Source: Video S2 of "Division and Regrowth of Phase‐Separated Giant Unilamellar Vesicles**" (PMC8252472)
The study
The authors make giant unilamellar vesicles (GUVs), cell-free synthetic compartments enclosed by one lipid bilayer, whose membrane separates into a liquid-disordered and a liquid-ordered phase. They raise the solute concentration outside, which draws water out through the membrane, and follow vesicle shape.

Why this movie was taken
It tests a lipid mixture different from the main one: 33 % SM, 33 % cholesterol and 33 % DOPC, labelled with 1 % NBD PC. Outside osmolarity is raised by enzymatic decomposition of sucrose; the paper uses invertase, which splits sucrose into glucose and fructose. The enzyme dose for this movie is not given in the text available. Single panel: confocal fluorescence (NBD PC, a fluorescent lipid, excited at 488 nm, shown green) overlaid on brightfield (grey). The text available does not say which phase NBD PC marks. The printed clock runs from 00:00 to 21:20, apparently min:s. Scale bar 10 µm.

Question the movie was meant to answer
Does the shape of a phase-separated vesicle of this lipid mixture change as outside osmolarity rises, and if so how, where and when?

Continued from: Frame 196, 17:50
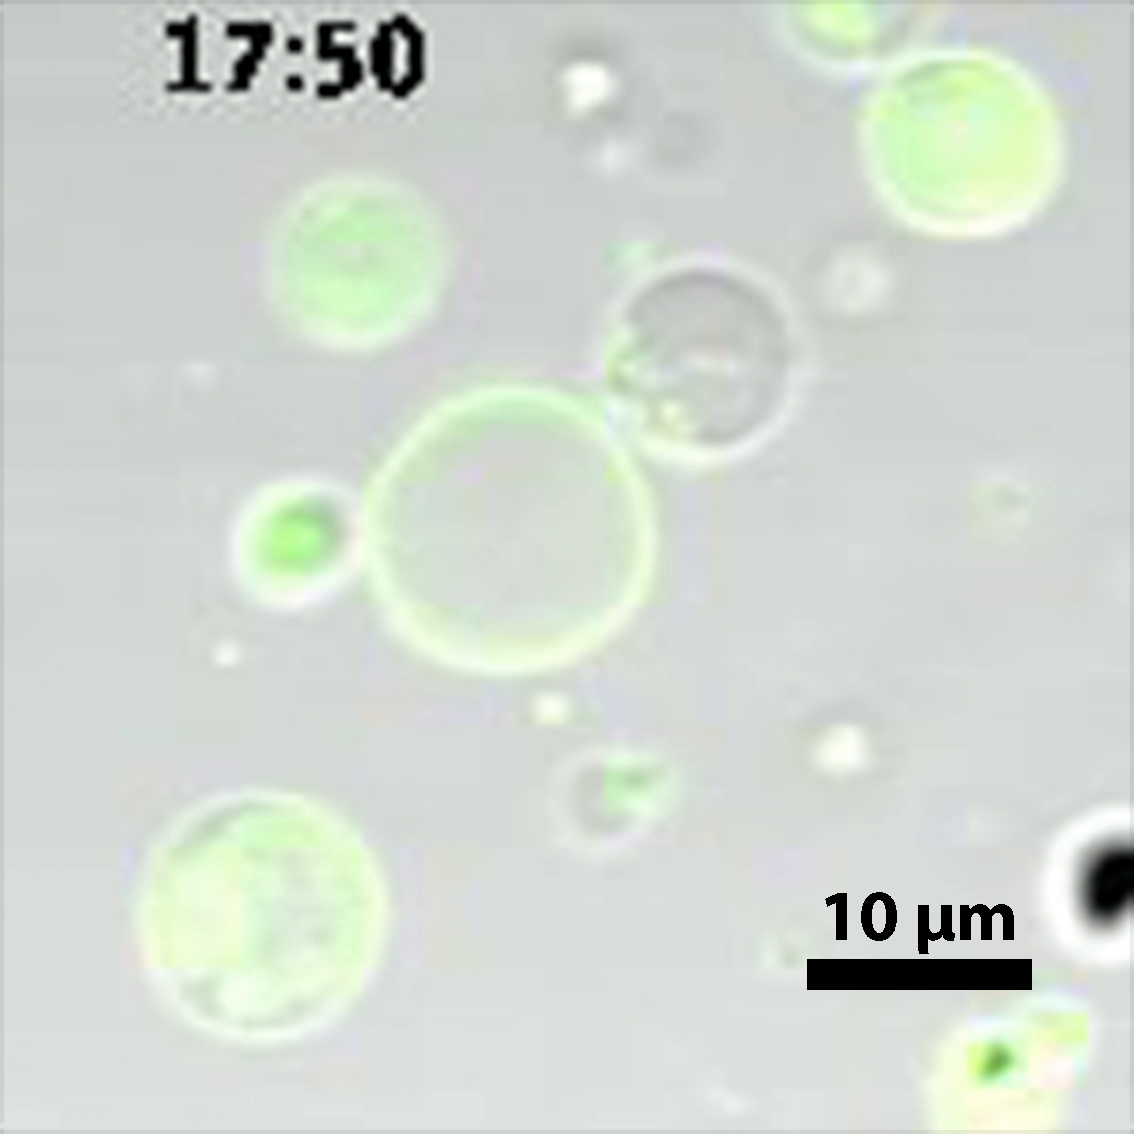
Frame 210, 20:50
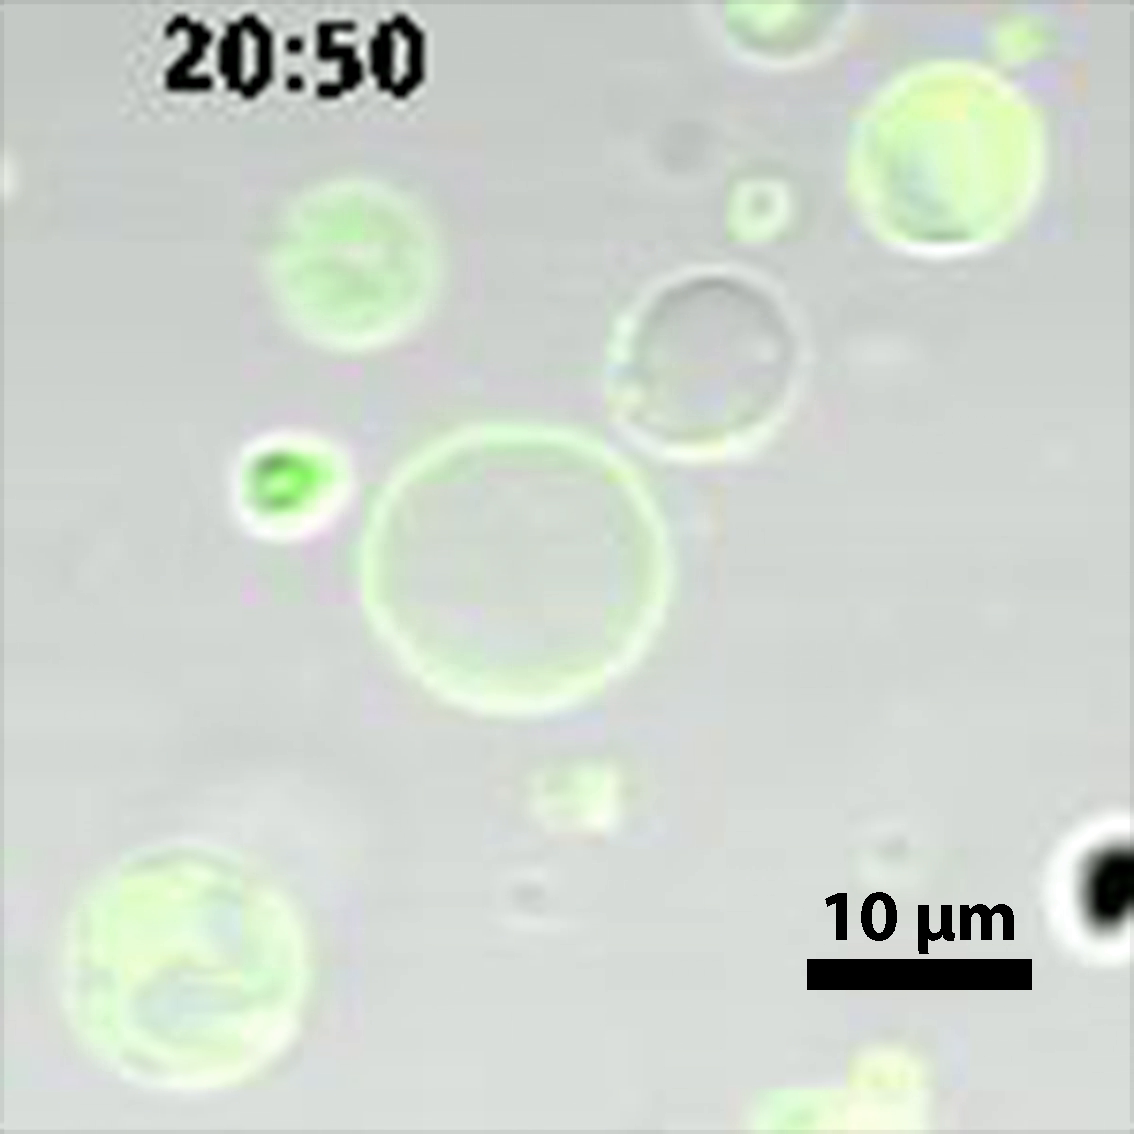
The vesicle now appears to have split in two, with its former bud sitting apart from the NBD PC-rich body. The separation is not a single step: after 17:50 the centres come back to about 10.5 µm by 18:40–19:20, with the pair touching or overlapping in projection. They then separate fairly steadily, to about 11.5 µm at 20:10 and nearly 13 µm by 20:50. The body moves away while the bud barely shifts, and after 20:10 a gap of 1–2 µm opens between two closed outlines. Line tension cutting through a narrowed neck at the domain boundary would produce this, but a thin unseen tether could persist.

The body also becomes wider and slacker. Its width rises from about 12.9 µm to 13.5 µm at 18:00 and stays there, while neighbouring vesicles do not change, and its outline elongates along one axis at 19:20 and across it by 20:50, when it spans about 14 by 13 µm. A taut sphere would not flicker like this, so spare membrane is probably present, as water loss would provide. The broader section may be a slack vesicle flattening, or it may simply be cut nearer its equator; it is not evidence of volume loss by itself. The small bright vesicle drifts near the body without visibly fusing, so its contact was incidental. Labelled spots persist along the bud's body-facing edge.

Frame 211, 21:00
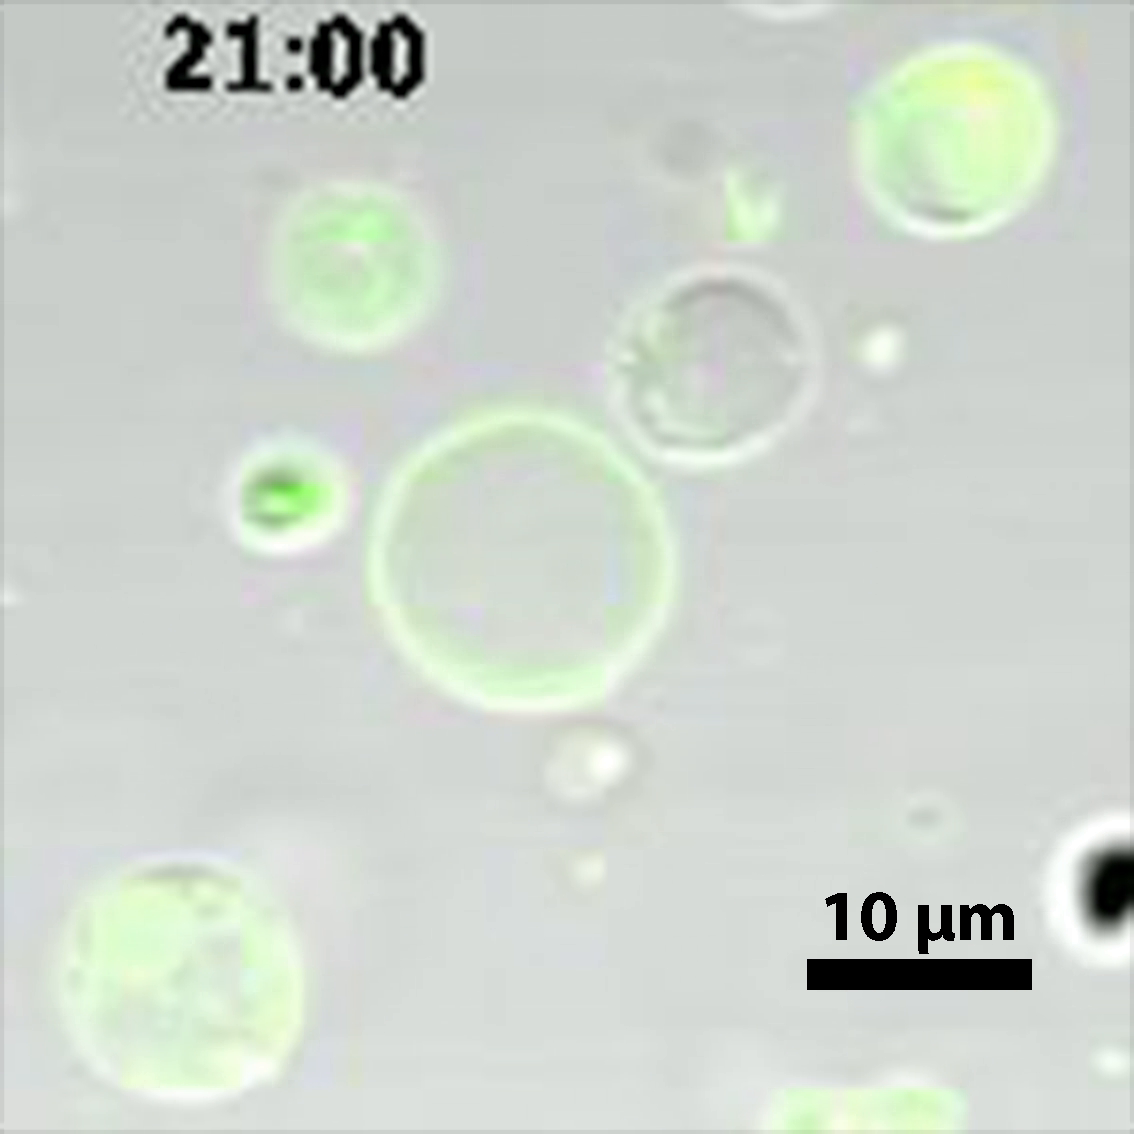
The two daughter compartments stay apart over these ten seconds, with no new shape transition. The NBD PC-rich body and the former bud remain separate closed outlines, although their centres come slightly closer, from nearly 13 to about 12 µm. The gap persists but does not widen in this step. A change this small is within what Brownian drift or measuring error would give, so the approach does not reveal a tether pulling them together, nor does the remaining gap rule one out.

The body relaxes from its sideways elongation toward a rounder outline, about 13.5 by 14 µm. A shape that changes and partly recovers within ten seconds fits a slack membrane undulating thermally, with modest spare area, and agrees with the shifting outline it has shown since about 18:00. Volume loss remains unmeasured.

The former bud keeps labelled spots on its body-facing side, so it still carries some NBD PC-rich membrane, either as domains or as adhering vesicles.

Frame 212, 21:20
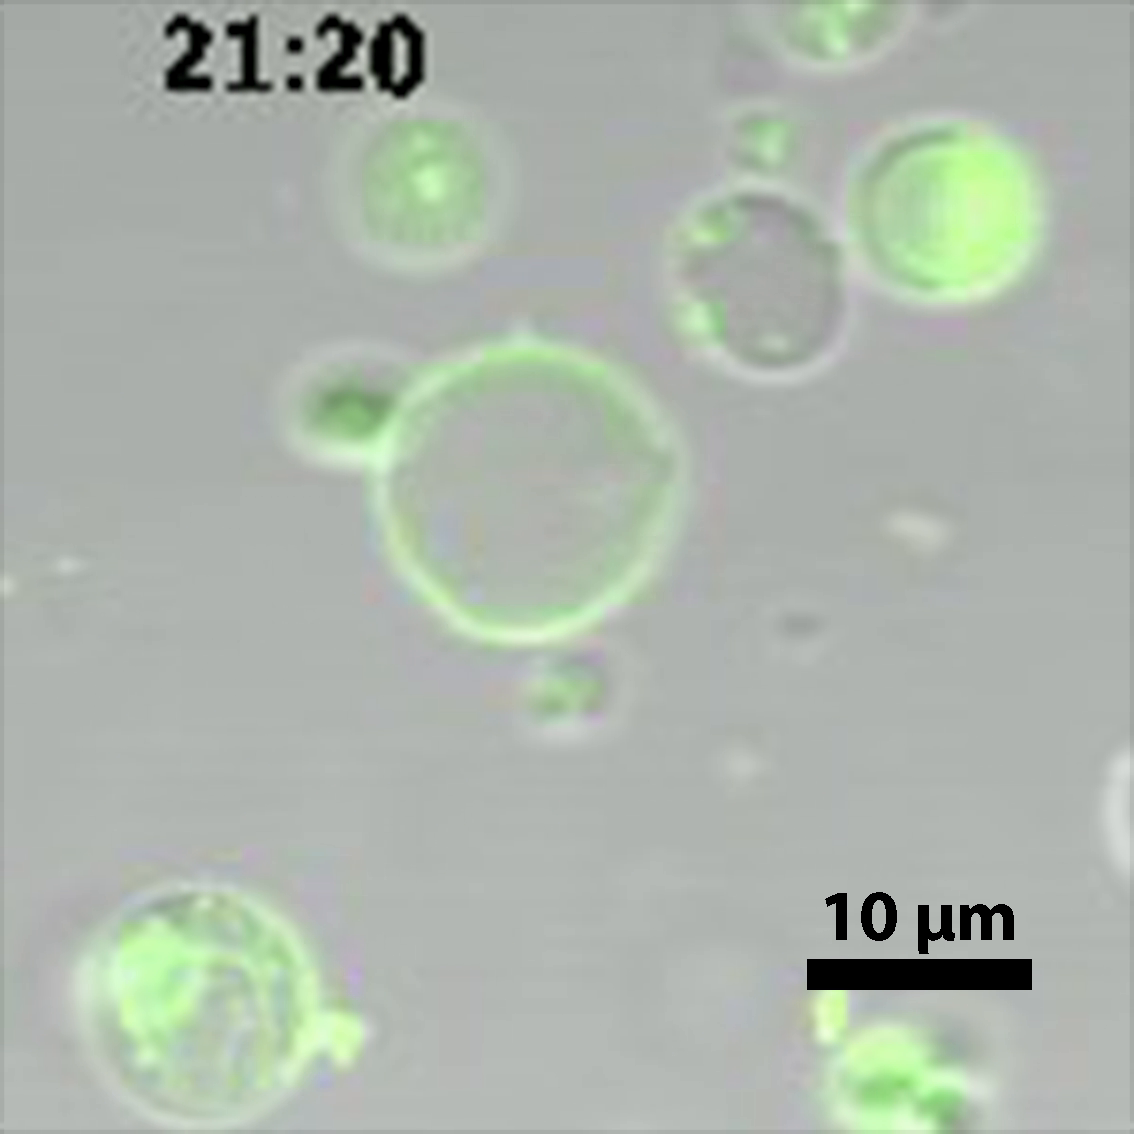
The two daughter compartments move decisively apart, strengthening the case for fission. In 20 seconds their centres go from about 12 to 14 µm, and the gap between closed outlines grows from about 1 to roughly 3 µm. Both drift broadly the same way, but so does an unconnected neighbour, while another moves the opposite way, so the shared drift is no sign of a tether; one too thin to see still cannot be excluded.

The NBD PC-rich body stays near 13.5 µm, with a slight corner in its rim, hinting at slack membrane. The former bud is slightly oval, now abuts a different vesicle, and keeps labelled spots, so the compartments separated without sorting all labelled membrane. This frame is displayed with a different brightness, so the signal cannot be compared with 21:00.

Line tension severing the domain boundary, helped by osmotically freed membrane, remains the likeliest cause. Theory for two-domain vesicles predicts that deflation closes the neck at the domain boundary and that large line tension or spontaneous curvature can then cleave it [PMC10784401]. However, shrinkage was never resolved, the bud predated the recording, and two adhering vesicles coming unstuck would end similarly, although the cap's further bulging in the first minute fits that less well.

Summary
This cell-free vesicle has only its bilayer to shape it. Line tension tends to shorten the boundary between its two domains, and water loss should free the membrane that lets the boundary narrow. At 00:00 an NBD PC-rich body about 14 µm wide already carried an NBD PC-poor cap across a wide junction. The cap is probably liquid-ordered, though the label's preference is not established.

The cap bulged further within the first minute: its far edge moved from about 11.8 µm to 13.5 µm from the body's centre by 01:10, by real budding or partly by turning. Focus changes and tilt then hid the junction until about 05:30. From 07:40 to 17:40 change was slow: the body stayed near 13 µm, the bud at 8–9 µm, and their centres about 10 µm apart. A labelled wall already lined most of the contact by then. It was pressed into the body until about 10:00, lay level with the rest of the rim by about 12:30, and strengthened by 16:00–17:10. The two looked like touching spheres in one frame at 17:50 and overlapped again by 18:40–19:20. From 18:00 the body was also wider, about 13.5 µm, with a shifting outline. A gap appeared after 20:10 and reached about 3 µm by 21:20. The most likely reading is fission at the domain boundary, with no volume loss resolved.

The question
Partly. The movie shows one vesicle of this mixture going from partly budded (00:00), through further bulging (01:10) and a slowly tightening junction (10:00 to 17:10), to two separate closed compartments (20:50, 21:20). The final separation occurs late, after about 19:20, at the junction between the NBD PC-rich and NBD PC-poor membranes.

It does not show that rising osmolarity caused this. The bud was present at the start, shrinkage was never clearly measured, osmolarity was not recorded, and no enzyme-free vesicle is shown. The neck was never resolved, so it may have been narrow long before the compartments parted, and a thin tether or two adhering vesicles coming apart remain possible. Line-tension fission helped by freed membrane fits best; theory for two-domain vesicles predicts this sequence on deflation [PMC10784401]. The onset of budding is not captured.

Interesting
First, the former bud keeps labelled spots (14:40, 21:20). They could be small NBD PC-rich domains, meaning division sorts lipids incompletely, or small adhering or enclosed vesicles. I am confident they persist, not what they are. A second phase marker with z-stacks, and photobleaching to test continuity with the bud membrane, would tell.

Second, the bud's interior looks darker than the body's in brightfield (14:40, 21:20). If they once shared a lumen, contents should match, so different contents would suggest an early seal or two original vesicles. The labelled wall across the contact from 07:40 would fit an early seal. I am unsure, because focus, curvature and tilt also alter what is seen. An encapsulated dye, bleached in one compartment, would test this.

Third, the body broadens by about 5 % around 18:00 and its outline starts to shift, while neighbours keep their widths. A membrane going slack and flattening, or a change of the plane cut through the body, could explain it. I am confident of the broadening, not the cause. A z-stack giving volume and area, with and without enzyme, would tell and would show the water loss directly.

